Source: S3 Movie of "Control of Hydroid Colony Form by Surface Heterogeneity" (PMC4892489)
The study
This hydroid lives attached to surfaces as a network of tubular stolons, each enclosed in a secreted chitinous sheath (perisarc), with feeding polyps on top. Stolons lengthen at their tips and branch sideways. The authors grow colonies on silicon wafers etched with grooves of various sizes and spacings and ask whether stolon tips respond to surface relief.

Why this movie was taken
It follows a representative colony (one of 8 replicate wafers) of a single wild-collected strain, P3, on a wafer etched with a grid in the shape of the Yale Y logo. Channels are 50 µm wide and 50 µm deep, crossing at 90° every 100 µm (one figure legend says 150 µm); the grid serves as the scale. Colonies were started from explants at the base and the tops of the arms. These are unstained top-view photographs of the living colony; there are no fluorescent markers. Polyps can hide the stolons beneath them. Printed labels give the day, from day 7 to day 179; imaging was about monthly.

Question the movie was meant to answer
Where do stolons and polyps appear over time, relative to the etched pattern?

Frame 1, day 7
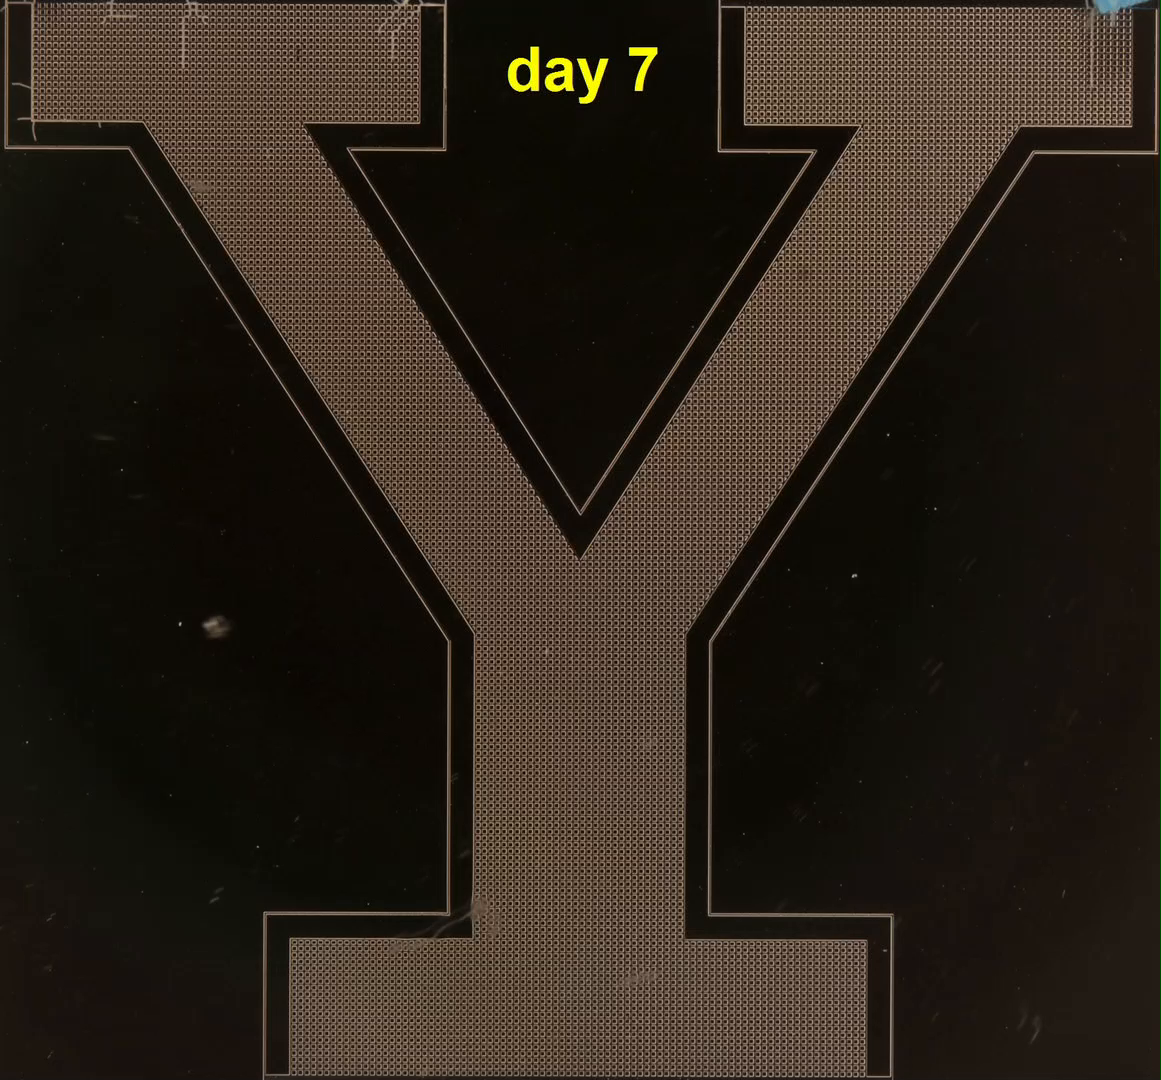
Podocoryna builds its colony as a network of tubular stolons, two epithelial layers around a fluid-filled canal, inside a chitinous perisarc that the outer epithelium secretes. In hydroids generally, polyps catch and digest prey and contractions pump the food-laden fluid through the canals, supplying the tips. A stolon tip advances over the surface by cycles of extension and partial retraction, with its new perisarc still soft, then hardening behind it, so whatever path the tip takes becomes fixed. The experiment asks whether that tip senses relief: it can drop into a channel, follow walls and choose at each crossing, or cross onto smooth silicon.

At day 7 the colony has barely begun to leave its explants. A few thin, pale stolons extend from the top of the left arm, mostly straight and parallel to the grid axes, with right-angled bends or branches, as expected if channels steer the tips. Yet short stolons also lie on the smooth margin beside that arm, one gently curved, so flat silicon is not closed to them. Fine vertical streaks near the outer corner of the right arm may be early stolons, and the faint threads where the stem meets the base are ambiguous. Most of the Y is uncolonised, and I see no clear polyps away from the explant edges.

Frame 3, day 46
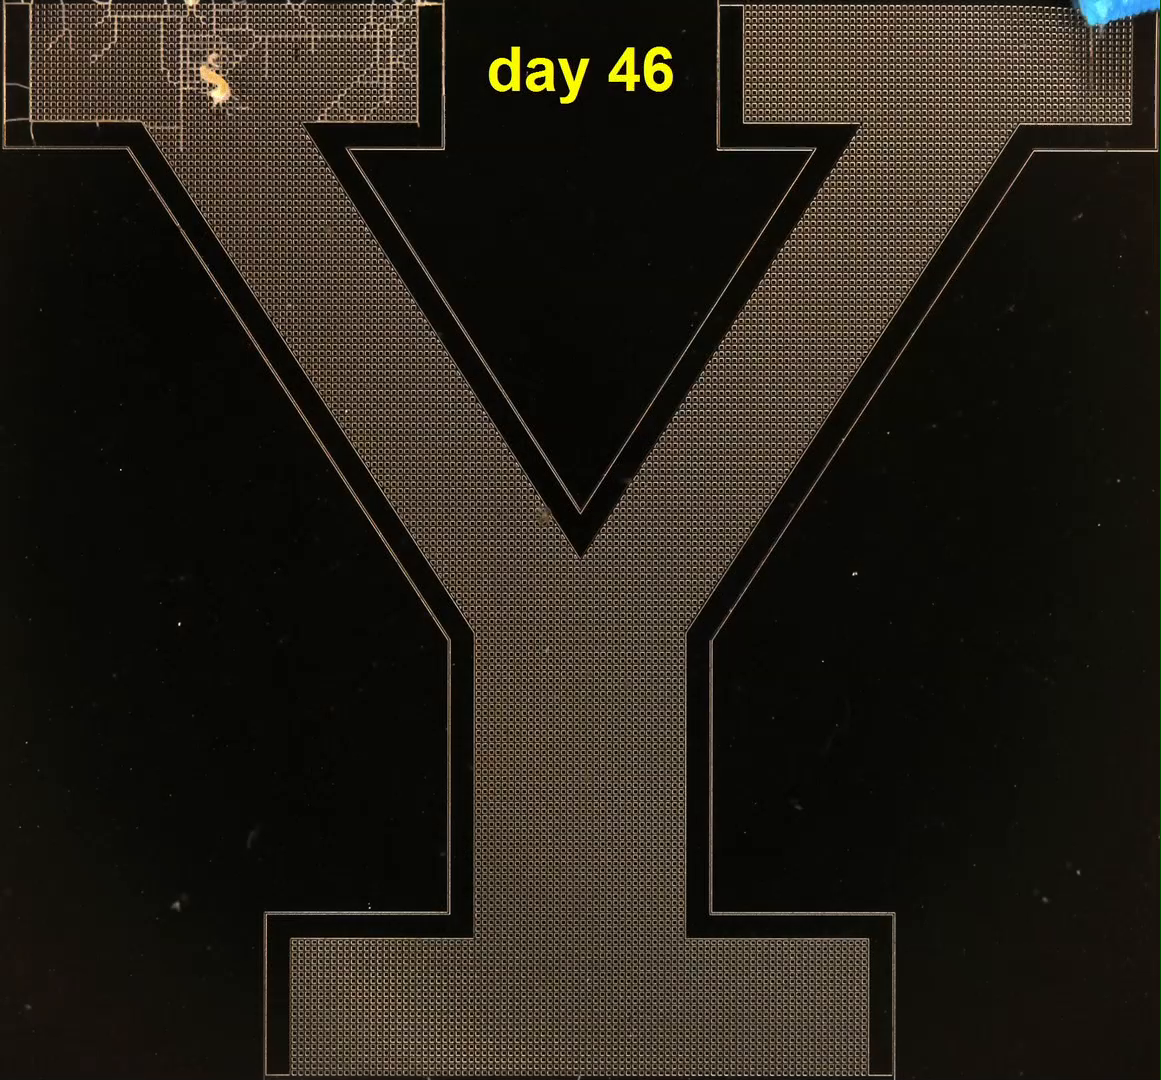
The left-arm colony has moved from exploratory runners to a feeding network. Over 39 days its stolons have lengthened and branched across the top of that arm, and one runner has advanced about 12 grid spacings along a single channel to the start of the diagonal limb; an image at day 22 shows many of the other routes already laid. Most stolons run along the grid axes and turn or branch at right angles. The oblique runs look like staircases, as expected if a tip held by channel walls alternates direction at successive crossings. This supports steering by relief, while the few stolons on the smooth margin have barely extended, though one has reached the outline.

A stout, cream-orange polyp now stands amid the densest stolons, well away from the explant edge. It probably budded from a stolon there, adding a local mouth and pump to the shared canal; its colour may reflect food in the gut.

The right arm has hardly advanced. One of its early streaks fills a single channel and has kept its place since day 7, as perisarc would, so it is probably a stolon that stalled; its outer part has faded, perhaps because living tissue withdrew. The base shows no clear colonisation. The earlier threads at the stem-base junction are gone, so they were probably debris, since perisarc should persist.

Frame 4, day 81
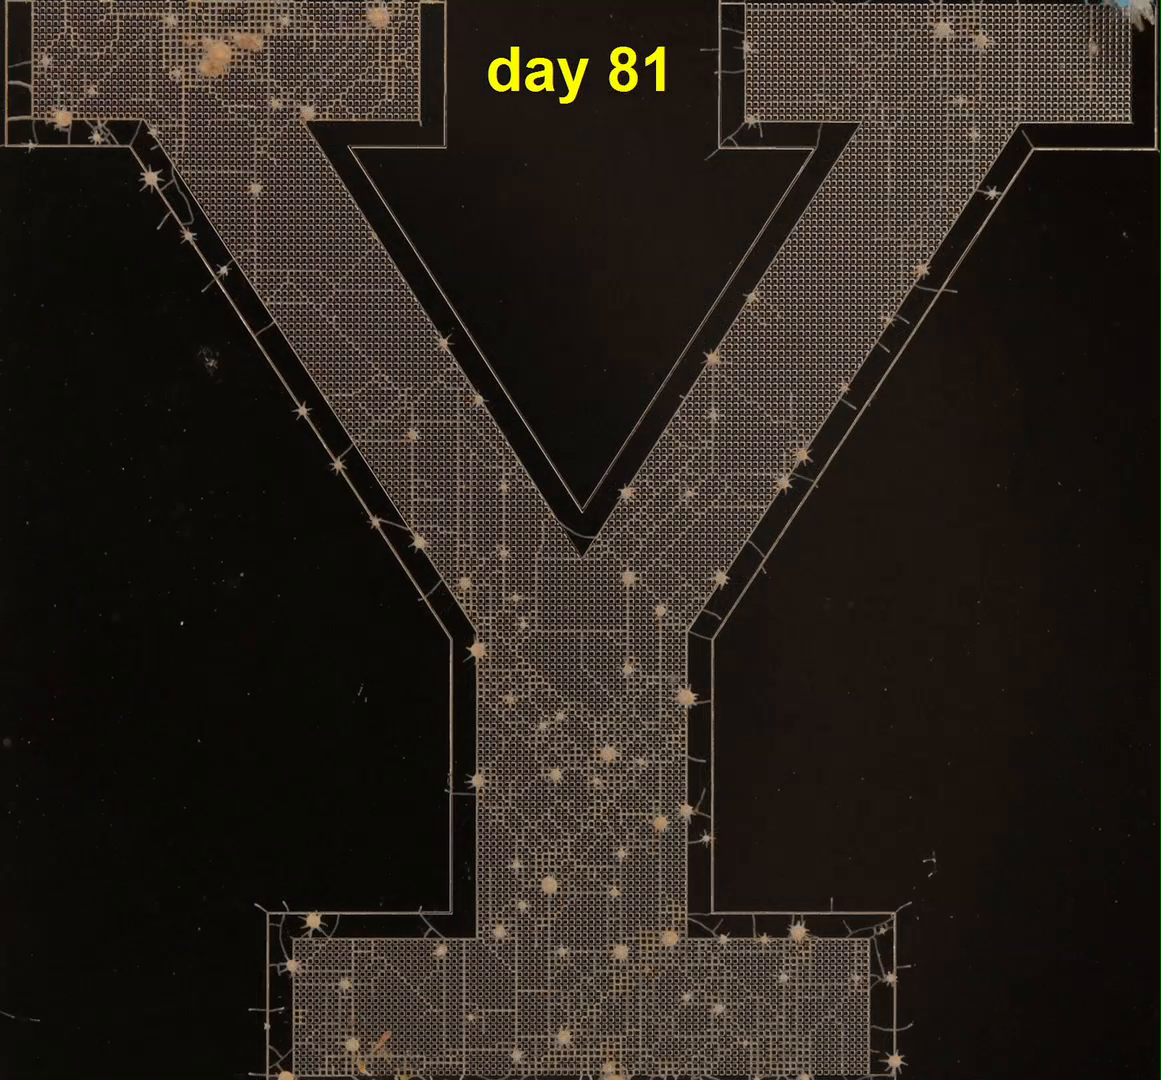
The colony has shifted from local establishment to rapid, pattern-wide spread. In 35 days stolons have reached both diagonal limbs, the stem and the base, and dozens of polyps now stand along them, many with tentacles spread like stars. One polyp stands on the right arm's early straight runner, which supports reading it as a stolon. More polyps mean more feeding and pumping, which probably fuels further tip growth and branching. Growth probably came from several explants, but the monthly gap hides which fronts met or fused.

Inside the grid, stolons still keep to its axes, with oblique stretches built as staircases. The network is dense in the stem, and its small and large polyps suggest budding at different times.

At the edge, tips now cross the smooth margin as bare, often curved stolons. The outline looks thicker and carries polyps, so stolons probably follow it too. Several stolons also cross the outline, ending within about three grid spacings, so the groove does not stop every tip. The open silicon beyond stays nearly empty. That fits relief holding most tips, unless outside growth was trimmed.

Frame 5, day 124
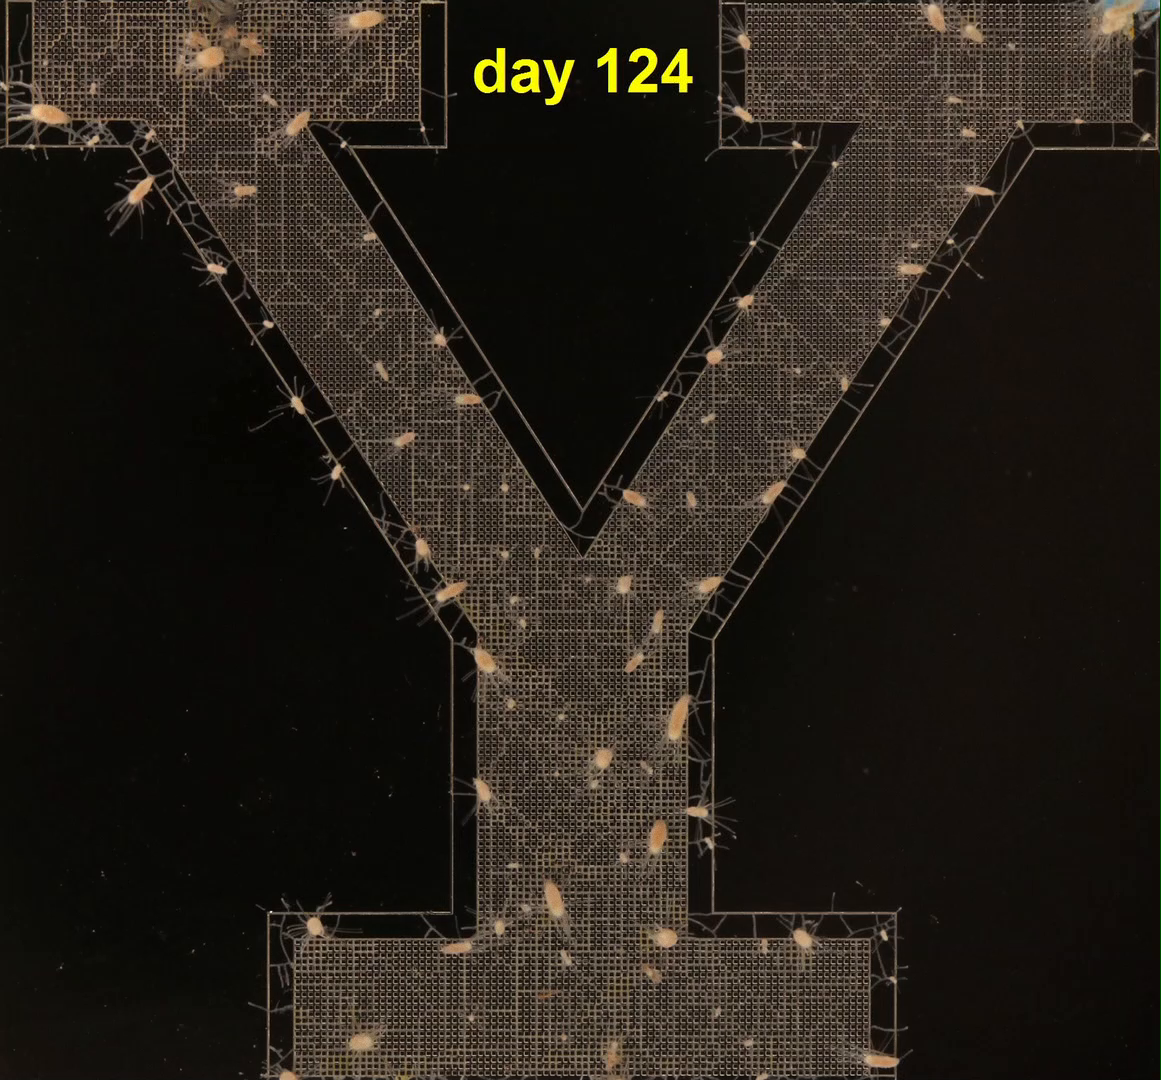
The colony has shifted from spreading across the pattern to filling it in. Over 43 days its stolons have thickened the mesh within the grid, especially in the diagonal limbs, probably by branching from established runners, and they still keep to the channel axes.

The clearest growth is on the smooth margin. The inner edges of the V, almost bare at day 81, now carry stolons that leave the grid, fork and meet the outline. The curved stolon at the V's apex has kept its path, as set perisarc should, and now has a branch to the outline's corner. New polyps stand on or beside the inner outline of the right limb, so stolons there are probably supplied and fed.

Many large polyps hold their earlier positions with bulkier bodies, though leaning or extension exaggerates size. Most small polyps in the stem also keep their places but look contracted, with only a few lost or moved, so turnover is limited. Beside the large left-arm polyp, lobed bodies without long tentacles may be early reproductive polyps.

Beyond the outline, stubs remain short despite vigorous growth inside. Several at the base are shorter than at day 81, one near the right arm has gone, and a fragment lies detached at a base corner. Perisarc should persist, so these ends were probably cut or broken, and their shortness is weak evidence that relief holds the tips.

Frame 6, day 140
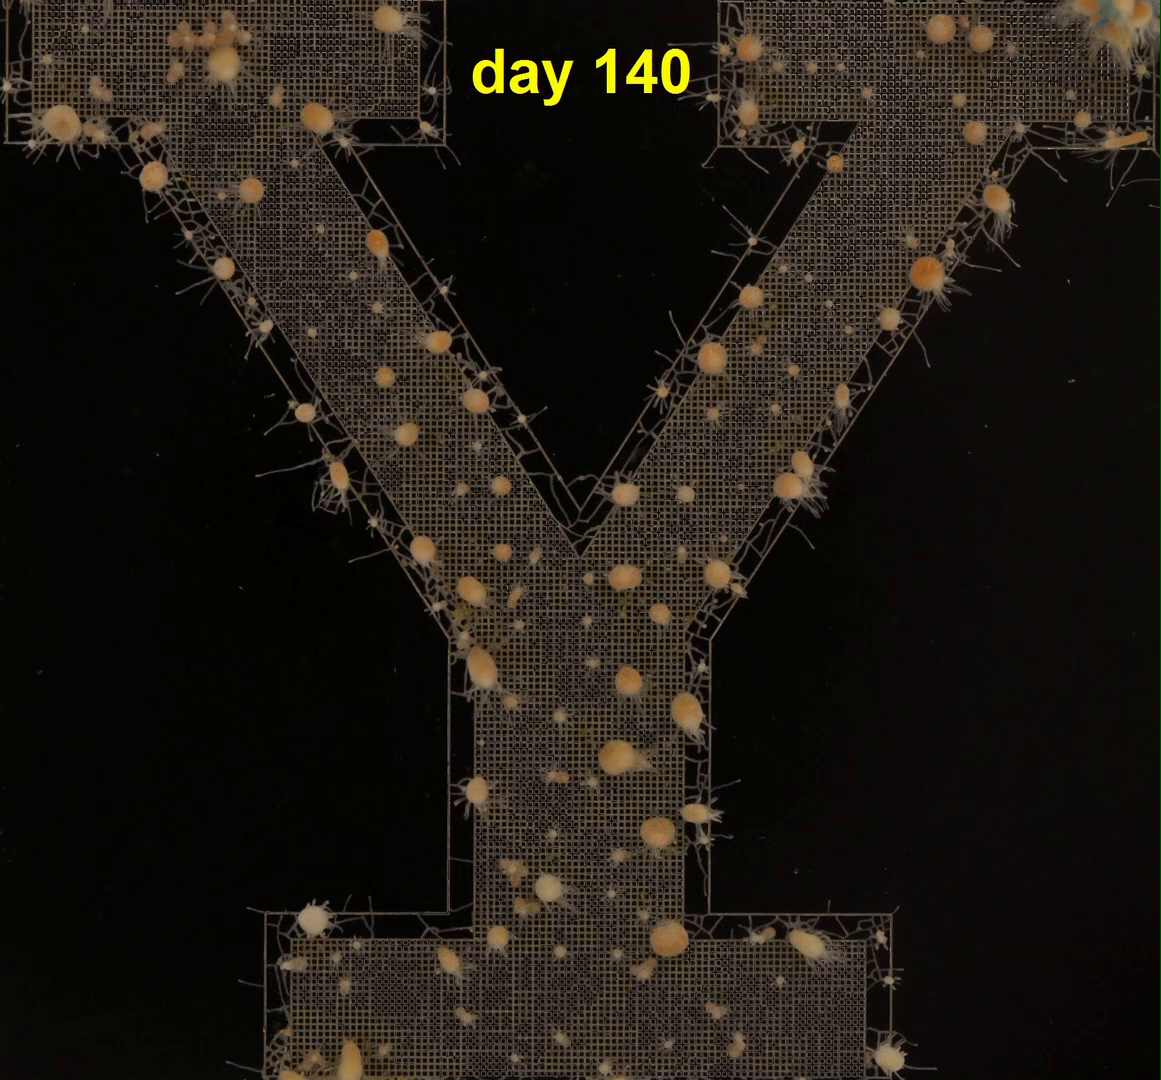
The colony has filled in further over 16 days, and many polyps now look distended with food. In the stem, large polyps that were slender at day 124 are now about half as wide again, some almost globular, at the same positions, so this is a change in existing polyps rather than turnover. A recent meal stretching the gut is the likeliest cause, with contraction and an end-on view contributing, so the swelling need not mean growth.

More small, pale polyps dot the grid, probably new buds; some may have been contracted or hidden earlier. Lobed bodies with pale tips now cluster around the large left-arm polyp and stand near the stem's foot and on the base. They are probably reproductive polyps bearing medusa buds, which mature *Podocoryna* colonies form (PMC4567339), though single buds are not resolved.

Stolons now occupy the channels so evenly that single staircases are hard to trace. On the smooth margin, forking stolons have joined into meshes, at the right arm's inner corner and around the V's apex, probably by fusing their canals. The stem's left margin has only scattered crossings, far fewer than its right.

Tips have also gone well past the outline. Stolons there run up to about eight grid spacings over flat silicon, some branch, and one near the V's apex arches between the limbs. Several leave at the sites of earlier stubs and continue margin stolons, so they are not just tentacles: the groove is a leaky barrier.

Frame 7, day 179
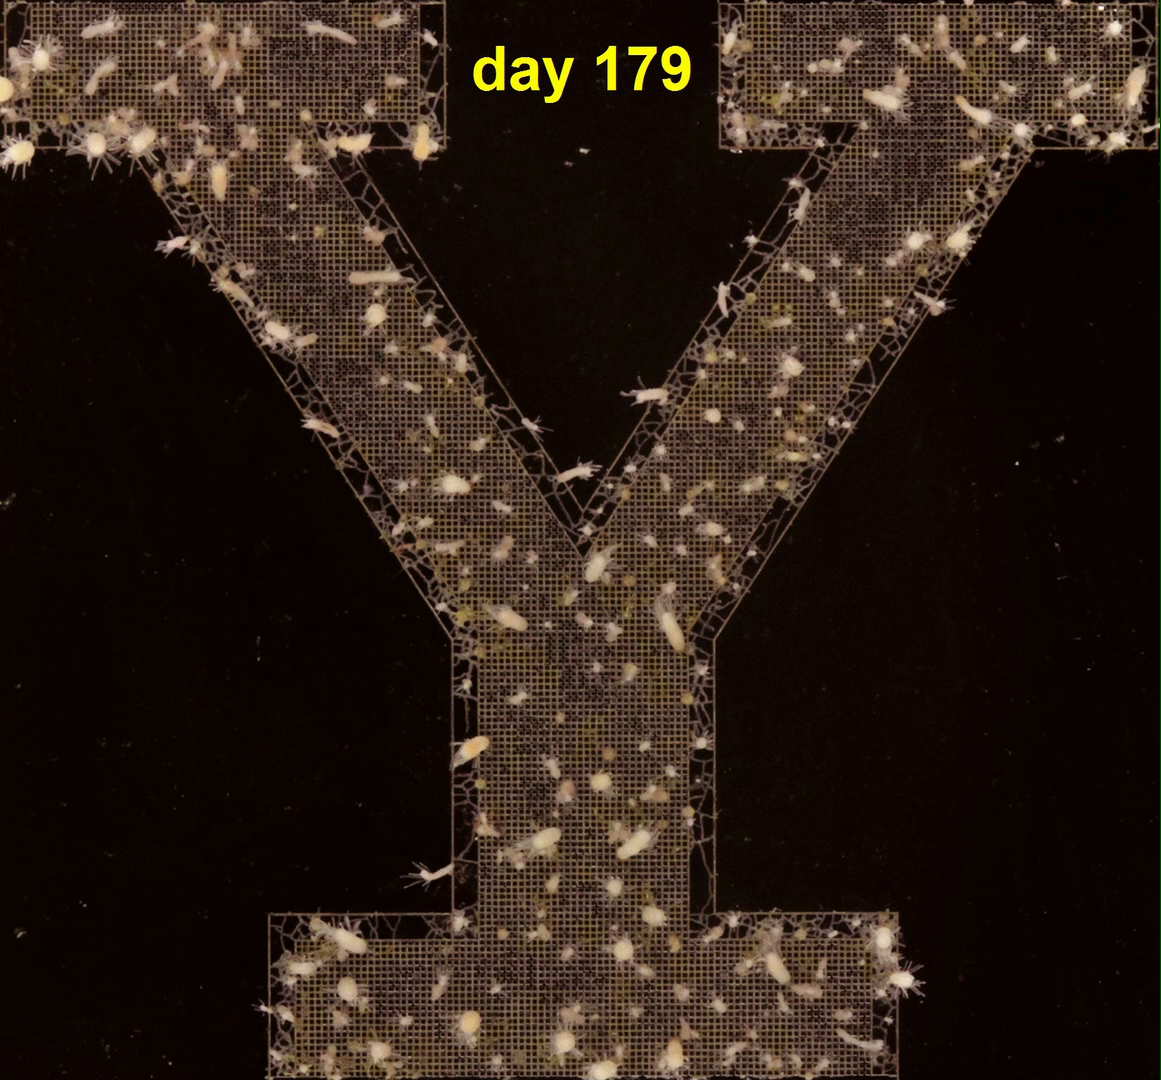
The colony has nearly completed its network inside the pattern. Over 39 days stolons have closed gaps in the grid, so the channels look almost continuously occupied, and on the smooth margin forked runners have become polygonal meshes along both limbs. The stem's left margin, only sparsely crossed at day 140, now carries patches of mesh too. These loops probably form when tips meet and fuse their canals, giving the gut fluid alternative routes.

Small polyps are more numerous, which suggests continued budding. Many large polyps are slimmer and paler, fitting emptied guts after the earlier meal, though lighting also differs and 39 days allows turnover. The dense polyp cluster at the right arm's outer corner is gone together with the foreign material it sat on, so the explant was probably removed by hand.

Beyond the outline, the long and branching stolons of day 140 have vanished on all sides, including stubs present since day 81, and the network now ends at the outline; only leaning polyps and tentacles reach past it. Tips do not withdraw hardened perisarc, so this growth was most likely trimmed away. The sharp edge therefore reflects handling and says little about whether the groove confines the tips.

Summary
A *Podocoryna* colony is one body: polyps catch food, a shared canal carries it, and stolon tips extend the network, leaving perisarc that fixes their route. At day 7 only a few stolons had left the explants, mainly at the top of the left arm, with one probable runner in the right arm. By day 46 they had branched across the left arm, with one large polyp among them. Between days 46 and 81 the colony spread to both limbs, stem and base and gained dozens of polyps. More feeding probably fuelled this growth, though separate explants may simply have started late. By day 124 branching had thickened the grid network, and stolons increasingly forked across the smooth margin. At day 140 many polyps were swollen, probably after a meal, lobed bodies suggested reproductive polyps, and stolons ran well past the outline. By day 179 most channels looked occupied, margin stolons formed polygonal meshes, small polyps were abundant and the outside stolons were gone, most likely trimmed. The movie thus shows exploration, spread and infilling, but monthly images cannot show tip movements, fluid flow or individual fusions.

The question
Partly. Stolons first followed grid axes with right-angled turns (days 7 and 46), then filled the grid (days 124–179), strongly suggesting that tips respond to relief. Preference is not absolute: a few lay on smooth margin at day 7, many crossed it by day 81, and it was meshed by day 179. Some also crossed the outline by day 81 and reached about eight grid spacings beyond it by day 140. The outline groove may capture many arriving tips, but outside growth later disappeared although perisarc should persist, so the empty silicon at day 179 cannot be counted as confinement. Polyps stood across the grid and along the margins and outline, so they appeared where stolons were; a separate response of polyps to relief is not shown. Late frames are less certain because polyps hide stolons and etched edges resemble occupied channels. This movie has no unetched control.

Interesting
First, network geometry changes at the grid edge: channels impose right angles, while smooth margin carries irregular polygons. In the same study's movie with crossings 700 µm apart, stolons likewise occupy channels first and later mesh the flat plateaus, mostly around polyps. Tips may branch and fuse similarly in both places, with walls setting only direction. The geometry is clear, the mechanism a guess. Time-lapse at minute intervals, with tracer particles in the canals, would test fusion and flow.

Second, polyps across the colony were rounded at day 140 and many were slimmer by day 179. Shared feeding could explain this, but contraction, viewing angle and turnover are alternatives; I am moderately confident. Imaging marked polyps before and after a meal of labelled prey would separate them.

Third, margins filled unevenly: stolons crossed the stem's right margin by day 81 and meshed it by day 140, while its left had only scattered crossings through day 140 and was partly meshed by day 179. Local food supply, explant position or chance exits could explain this. The delay is clear, its cause unknown. Compare exit sites across the eight replicates, then feed one side selectively.

